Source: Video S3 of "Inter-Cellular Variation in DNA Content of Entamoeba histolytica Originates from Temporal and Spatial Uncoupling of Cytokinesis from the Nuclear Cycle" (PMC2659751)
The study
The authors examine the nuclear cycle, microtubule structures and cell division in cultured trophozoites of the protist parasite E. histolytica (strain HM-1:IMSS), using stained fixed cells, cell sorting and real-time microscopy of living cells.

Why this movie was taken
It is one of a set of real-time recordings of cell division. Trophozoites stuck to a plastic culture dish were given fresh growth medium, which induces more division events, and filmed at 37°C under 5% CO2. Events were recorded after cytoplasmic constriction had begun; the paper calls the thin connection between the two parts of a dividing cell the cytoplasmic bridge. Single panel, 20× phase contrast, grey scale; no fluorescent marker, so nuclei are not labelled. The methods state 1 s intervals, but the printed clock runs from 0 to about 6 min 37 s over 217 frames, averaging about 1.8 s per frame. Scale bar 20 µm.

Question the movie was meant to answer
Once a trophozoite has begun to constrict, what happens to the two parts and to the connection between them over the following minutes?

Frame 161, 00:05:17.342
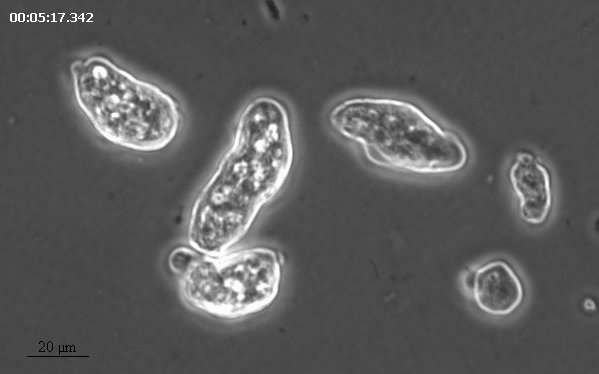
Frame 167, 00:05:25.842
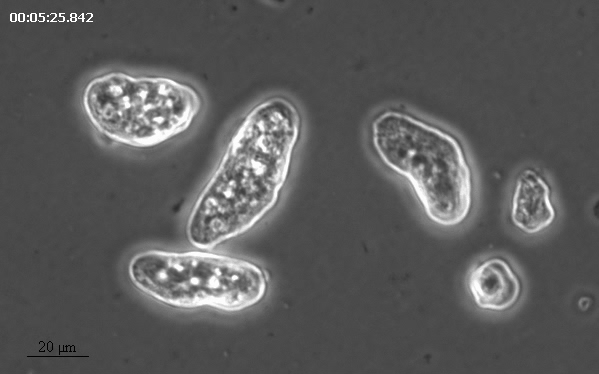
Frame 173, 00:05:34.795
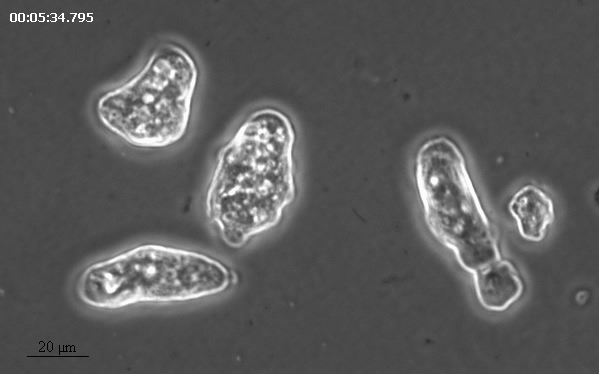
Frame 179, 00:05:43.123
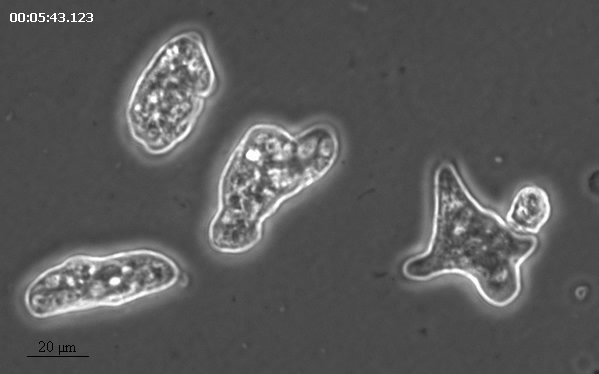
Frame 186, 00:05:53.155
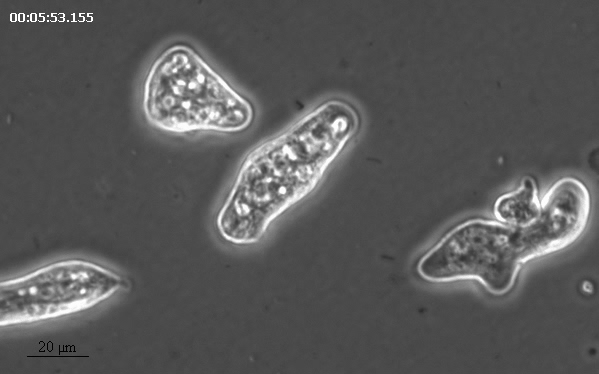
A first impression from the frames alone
Sister halves stretched about 90 µm apart come back together and open into one lasting amoeba. Seen: the larger daughter crawls back, touches the smaller by frame 173, and by frame 179 there is one granule-filled outline. It moves as one body to the end of the movie, with no internal edge in later frames. Known: late reversal of cytokinesis usually happens through a bridge that is still open, and free fusion is not the usual explanation for multinucleate E. histolytica. Inference: either an invisible tether remnant reopened or two sealed sisters fused. No thread is traceable for about 40 s before contact, so true fusion is a live possibility. Either route would raise ploidy or nuclear number if both halves hold nuclei.

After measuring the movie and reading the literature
Nearly separated sister amoebae merge back into one
In one recorded division, two halves of an Entamoeba cell pulled up to about 87 µm apart come back together when the larger crawls to the smaller and they merge within seconds, which is the aborted division the source paper itself reports with this movie.

The test that would settle how these halves joined cannot be run: nothing labels membrane, cytoplasm or nuclei, and there is no z-stack. What follows rests on one division.

A dividing Entamoeba histolytica cell had drawn itself into a large and a small half joined by a hair-thin thread. The first reader saw the halves return and become one amoeba, and that is correct. The recording has one gap, between frames 84 and 85, but the thread joins the same pair afterwards. The halves stand 75-87 µm apart for frames 70-120. The large half then passes through a cluster of amoebae and reaches the almost stationary small half at frames 172-173. Its identity there rests on following it by eye; its texture separates it from two of three neighbours, not from the third.

The merger is fast. A bright partition crosses the neck at frame 173 and is gone at 174. Bright granules then appear in the former small lobe, although its overall texture is no rougher than before contact. One body moves on for the last minute. In the same movie 3 of 3 non-sister contacts keep a wall, with barriers of 124-178 against 78-114 at the sister junction after frame 173; the margin is thin for the third small cell. I put coalescence at about 90%. Overlap or engulfment is less likely, since no inner edge is seen, but not excluded.

Whether the halves were still connected is undecided. The thread is last measured at frames 141-144, pointing at the large half, and contact comes about 40 s later, as the reader said. The measurement also fails in frames where the eye sees the thread, so its absence proves little. I favour a surviving or just-severed tether slightly over sealed halves.

The source paper reports this outcome: 8 of 40 divisions were not completed, the bridge contracted and the halves fused, with this video as the example. A review repeats that daughters re-fuse. The finding is therefore not new. One detail fits this example poorly: the gap stays near 80 µm until the large half crawls back, so no reeling-in is seen. Later work on E. histolytica reports no cell fusion, so sealed halves fusing would matter, but the other two movies show no rejoining. Ploidy and nuclear number cannot be judged; the paper shows that a half may lack a nucleus.

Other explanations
(1) One cell over or under the other, about 5%: no overlapping outline is seen for about 61 s, but no z-stack or membrane label exists to exclude it. (2) Engulfment of the small half, about 3%: no bright-bordered inclusion of its size after frame 174, and its outer edge becomes part of the joint outline. (3) Wrong identity of the large cell after the huddle, a few per cent: eye tracking is continuous in the frames sampled and texture excludes two of three neighbours, but not the bottom one. This rival affects only the word sister. (4) The bridge contracting and pulling the halves together, as the paper's text says: the gap stays 78-87 µm in frames 90-126 and closes while the large cell crawls through other amoebae on a curved path and the small one stays near x 484-500, y 286-292. Reeling-in is not seen; thread shortening as the large cell returns is not excluded.

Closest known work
Nearest: PMC2659751 (opened), the same event and movie, read as aborted cytokinesis ending in fusion of the halves; it says the bridge was not severed and contracted. Left as new: only the description of how the halves met in this one example. PMC6881465 (opened, passages): review; 10-20% of started Entamoeba divisions fail, the bridge retracts and daughters re-fuse. PMC4726151 (opened, passages): E. histolytica overexpressing EhPC4 contracts again without division; no cell-cell fusion seen. PMC6079502 (opened, passages): E. invadens trophozoites fuse during encystation, giant cells never fuse with normal trophozoites, no fusion seen in E. histolytica time-lapse; differs in species, stage and partners. PMC7641356 (not opened, abstract opening only): multiparental fusion in Cochliopodium.

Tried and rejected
Watershed label propagation leaked between touching cells. Free fan search for the thread locked on to fixed debris at 178-182 degrees and on halos; replaced by a targeted search with control directions, which still misses a thread visible by eye at 113-116 and 123-126. Texture s.d. as proof of mixing: rejected, because with edges excluded the merged values overlap precontact ones. Area additivity: indecisive. Repeated or spliced frames as the cause: one cut at 84/85, long before the merger; no near-zero frame difference. My first report described one neighbour contact as neighbour-neighbour; all five samples there involve the large daughter.

